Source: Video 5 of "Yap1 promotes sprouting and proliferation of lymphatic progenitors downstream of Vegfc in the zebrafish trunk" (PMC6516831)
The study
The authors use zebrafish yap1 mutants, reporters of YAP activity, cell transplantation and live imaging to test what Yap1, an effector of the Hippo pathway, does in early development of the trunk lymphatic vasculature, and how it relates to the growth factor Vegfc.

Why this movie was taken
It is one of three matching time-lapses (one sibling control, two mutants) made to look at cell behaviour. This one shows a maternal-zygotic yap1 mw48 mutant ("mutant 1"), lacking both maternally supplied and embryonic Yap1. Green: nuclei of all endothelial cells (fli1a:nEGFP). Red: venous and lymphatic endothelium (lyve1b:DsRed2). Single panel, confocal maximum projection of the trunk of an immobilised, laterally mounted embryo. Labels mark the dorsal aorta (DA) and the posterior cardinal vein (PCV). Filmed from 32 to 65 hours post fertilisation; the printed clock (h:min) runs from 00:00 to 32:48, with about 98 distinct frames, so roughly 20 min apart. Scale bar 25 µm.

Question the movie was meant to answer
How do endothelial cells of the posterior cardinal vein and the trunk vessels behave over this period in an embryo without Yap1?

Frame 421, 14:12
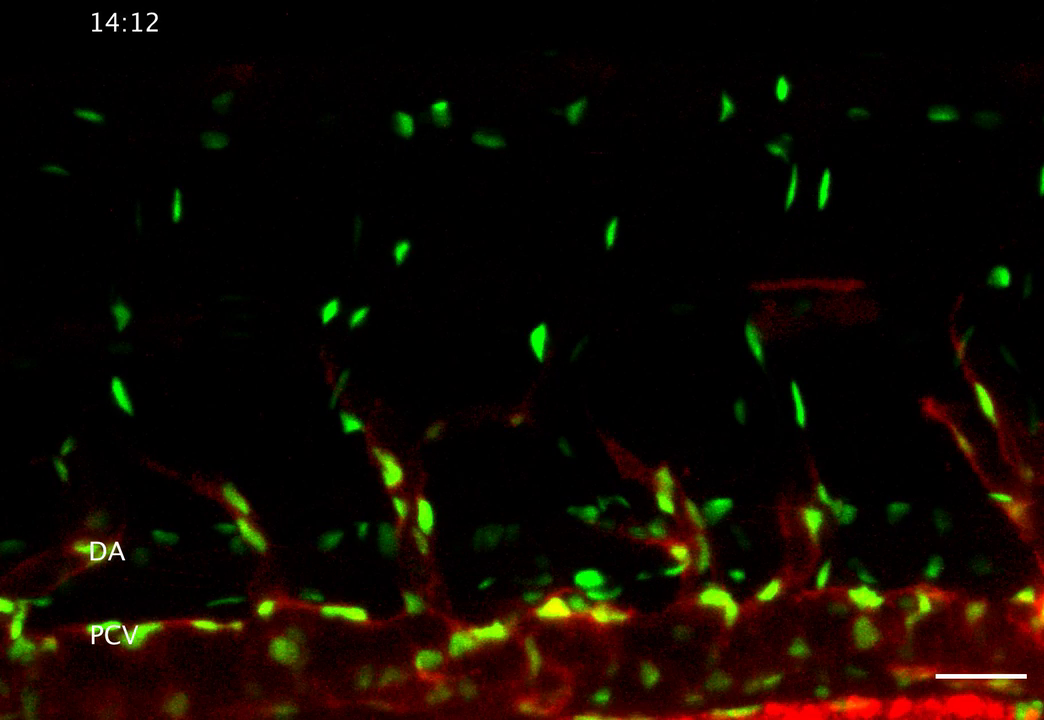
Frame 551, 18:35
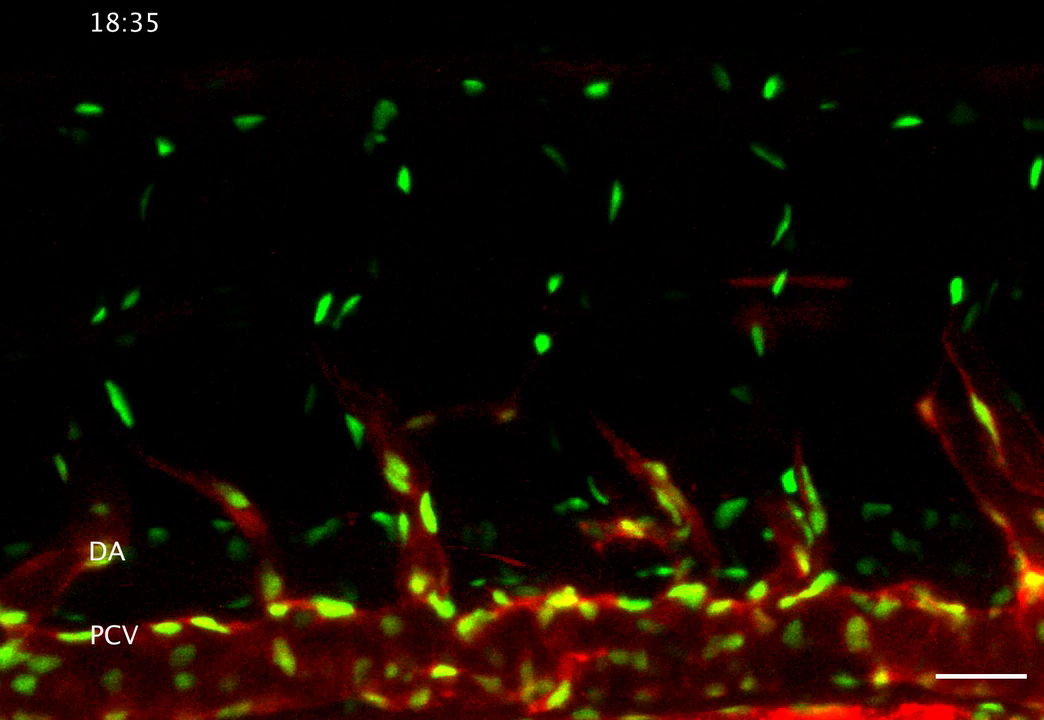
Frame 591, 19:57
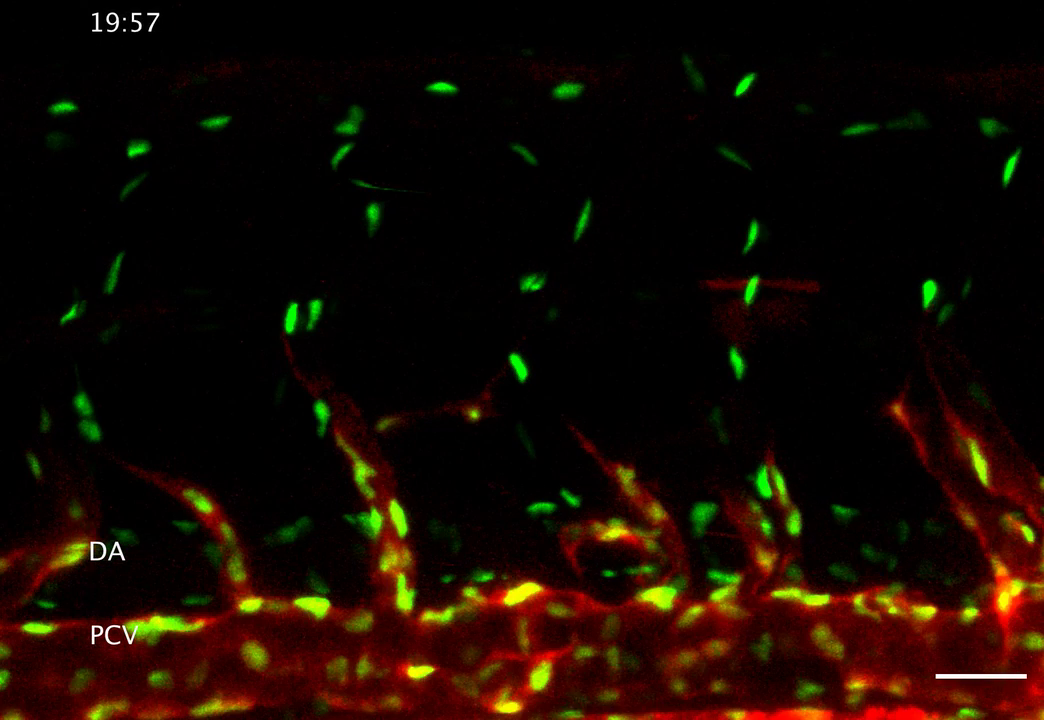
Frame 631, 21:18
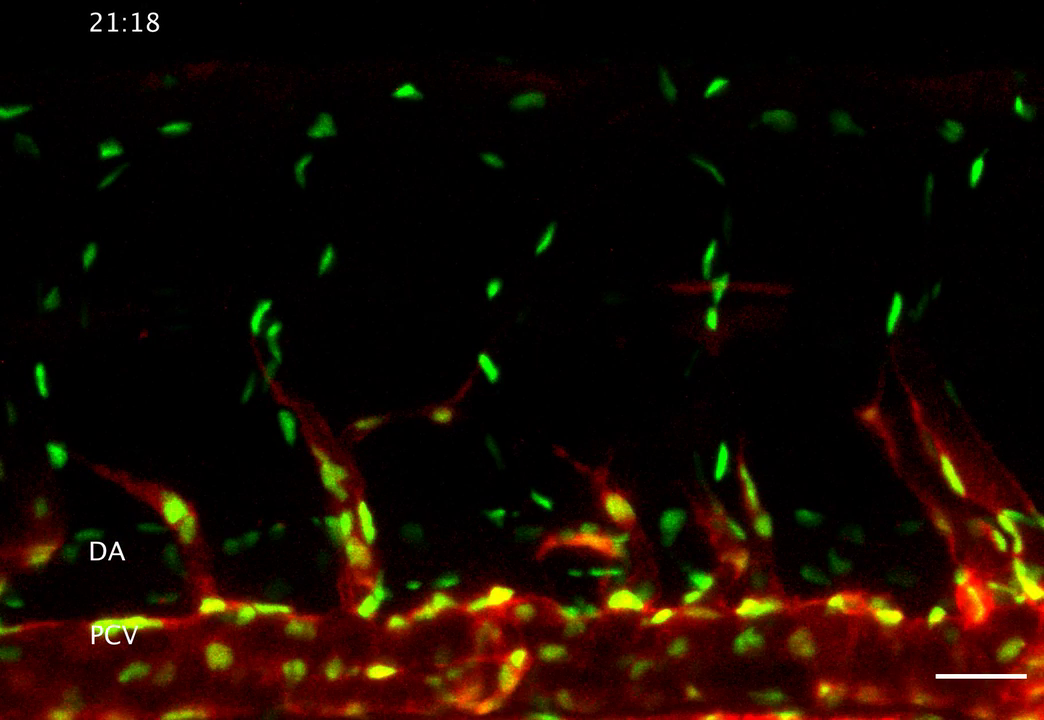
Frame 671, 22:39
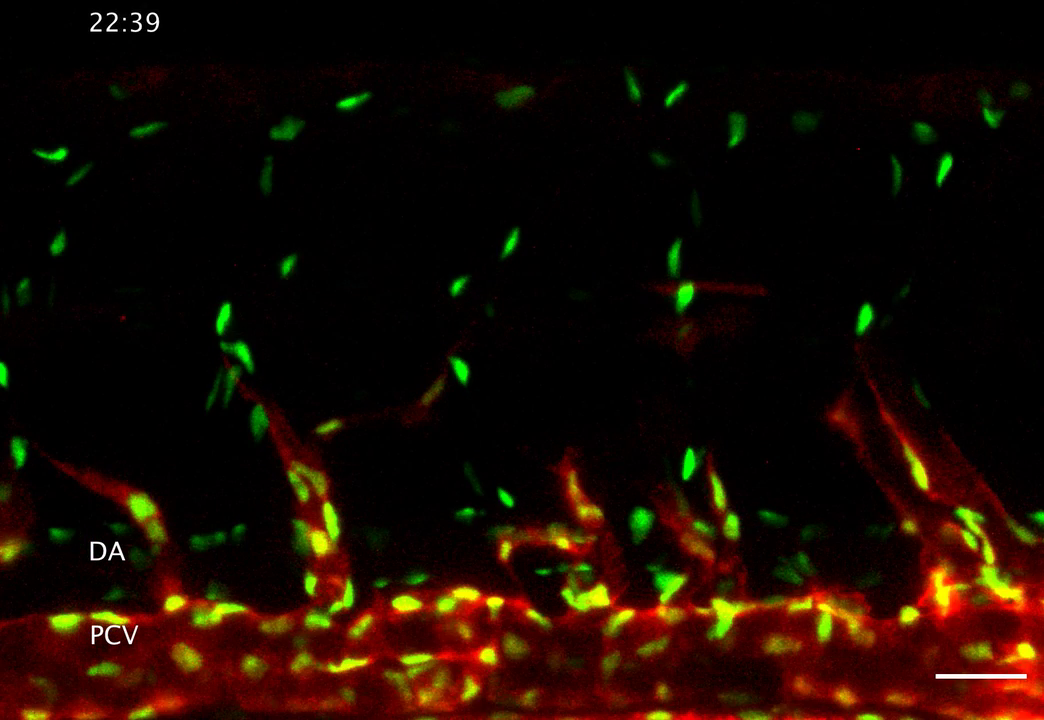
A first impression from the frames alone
Two arterial nuclei vanish together as the venous process below shortens. Seen in the frames: at 14:52–15:53 a thin DsRed2-positive process runs up to the arterial nuclei. By 16:34 the two nuclei above it are gone and the process is a shorter spike, while neighbouring nuclei stay in view. A bright DsRed2-negative nucleus then becomes distinct at the sprout tip. Inference: a vein–artery connection under tension may have snapped, with arterial cells recoiling into the sprout. Death or retraction of the arterial cells would also fit. The coincidence with venous contact makes a mechanical cause worth testing, since Yap1 is linked to junction and tension responses in other endothelia.

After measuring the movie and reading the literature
Two artery nuclei vanish after vein contact thins
In one zebrafish embryo lacking Yap1, a thin strand joining a vein sprout to a small artery faded, and in the next 20-minute frame the two artery nuclei just above it were gone; the embryo shifted and dimmed at that same moment, so whether the cells died, moved away or left the imaged volume cannot be told from this movie.

What limits this first: at the frame before the loss the embryo shifted 11 px and the field dimmed more than at any of the other 96 steps. The unprojected stack is not available, so it cannot be ruled out that the cells left the imaged volume. It is one event: two nuclei, one vessel, one embryo, and 0 of 2 other movies show the like.

What is seen: a vein sprout sent a thin red strand up to the lowest nuclei of the small artery above. The strand is continuous at 14:52 and 15:33 and faint at 15:53. At 16:13 it is at background, though both arterial nuclei are still bright, a little more dorsal and smaller. At 16:34 both are absent; green there falls from 87,201 to 392. No bright nucleus is gained just above or below in that frame. These are the two largest misses in a screen of 3,711 nucleus-steps; 12 other flagged cases viewed were not losses. Neighbours near and deep stay visible, and the pair does not return when brightness recovers.

Two parts of the first reading are corrected. The strand goes before the nuclei, and the thick spike barely shortens. The bright nucleus at the sprout tip appears 40 minutes later, at 17:14. It resembles the lost nuclei in brightness, but it is unseen for two frames, a dim nucleus already lay near, and the rise in sprout green proves little, since a control sprout varied as much. Its identity is open.

My reading, at about even odds, is ordinary remodelling: a temporary vein-artery link ends and the adjoining arterial segment regresses. Transient three-way connections, thin links, detachment, dorsal movement and cell death at the vessel base are described in PMC6737902, and sprout detachment in PMC6294260. Zebrafish lacking Yap are said to show more vessel collapse and regression (PMC5814147). What is left as new is only the speed and the two-cell extent in this vessel. The source paper mentions retracted venous sprouts, not this arterial loss, and its stills skip the moment; its reporting form adds nothing found.

A snap under tension is untested. Of seven steps with shifts of 10 px or more, one coincides with this event and six have no such loss; 20-minute sampling cannot resolve recoil, and the spike did not spring back. Death, shedding and sliding into the stump are also untested. No role for Yap1 can be argued from one event. The raw stack from 15:53 to 17:14 would be the deciding check.

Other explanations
1) Out of the imaged volume or masked (about 20%). For: the dimming is the largest in the movie, rank 1 of 97, at 481; the lower lost nucleus had already dimmed 40% (61k->37k), more than the field. Against: neighbouring near and deep nuclei and the muscle fibre stay visible, and the pair does not return in place once brightness recovers by 541. Test needed: unpublished z-stack.
2) Mechanical break, whether vessel tension or embryo twitch (about 25%). For: thread fades first, small dorsal shift, 11-px trunk movement at that step. Of 7 steps with shift >=10 px, 1 is at this event and 0 of the other 6 (571, 601, 611, 641, 651, 671) has an abrupt loss like it in the screen; 7 of 97 steps are this large, so coincidence is about 7%. Against: spike does not spring back; the first displacement is about 10 px and dorsal; 20-min sampling cannot show recoil.
3) Migration along the vessel in one interval (about 5%). Against: nuclei just above are matched one to one at 481, 491, 501; none added in the sprout at 491.
4) Video or segmentation artefact (<3%): clock advances, neighbours continuous.
5) Yap1-specific junction failure: not testable with one event.

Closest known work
Nearest: PMC6737902 (Geudens 2019; opened). Secondary venous sprouts commonly make transient three-way connections with primary ISVs, then sprout or DA link disconnects; regression includes thin membrane connection, lumen collapse, full detachment and cell death at the ISV base (regressing behaviour in 38% of ISVs even without secondary sprouts, ccbe1 morphants); cells of future vISVs move dorsally. Same: contact, disconnection, dorsal shift, cell loss low in an ISV. What is left as new: two nuclei of the lower-to-mid artery absent within 20 min of contact loss, in one yap1 mutant vessel.
PMC6294260 (Weijts 2018; opened): venous sprouts detaching from ISVs; arterial ECs displaced by venous ECs. Differs: not yap1 mutant, cell migration.
PMC6031709 (opened): brain vessel pruning, EC apoptosis in about 15%; differs in organ and visible apoptotic bodies.
PMC5814147 (Neto 2018; opened): introduction says yap null zebrafish have initially normal vessels but increased collapse and regression; mouse YAP/TAZ loss alters junctions, apoptosis unaffected. Differs: no single-cell event.
PMC5378338 (search abstract only): Yap/Taz needed FOR caudal vein plexus regression, opposite sign. PMC6516831 is the source.

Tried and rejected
Whole-movie vanishing screen in 3 movies, 12 other flagged cases viewed: no other loss. Frame duplication or splice: 98 regular distinct steps. Simultaneous shortening of the main process: rejected. Bright nucleus appearing at 16:34: rejected, 17:14. Mass balance as proof that the cells entered the stump: rejected, control sprout varies as much. Coincidence test of shift and dimming: came out against a clean reading (rank 4 and rank 1 of 97). Green debris in the gap: none. Red speck as debris: too common elsewhere. Could not be run: z-stack, recoil at minute resolution, death or membrane marker, count of comparable contacts across embryos.

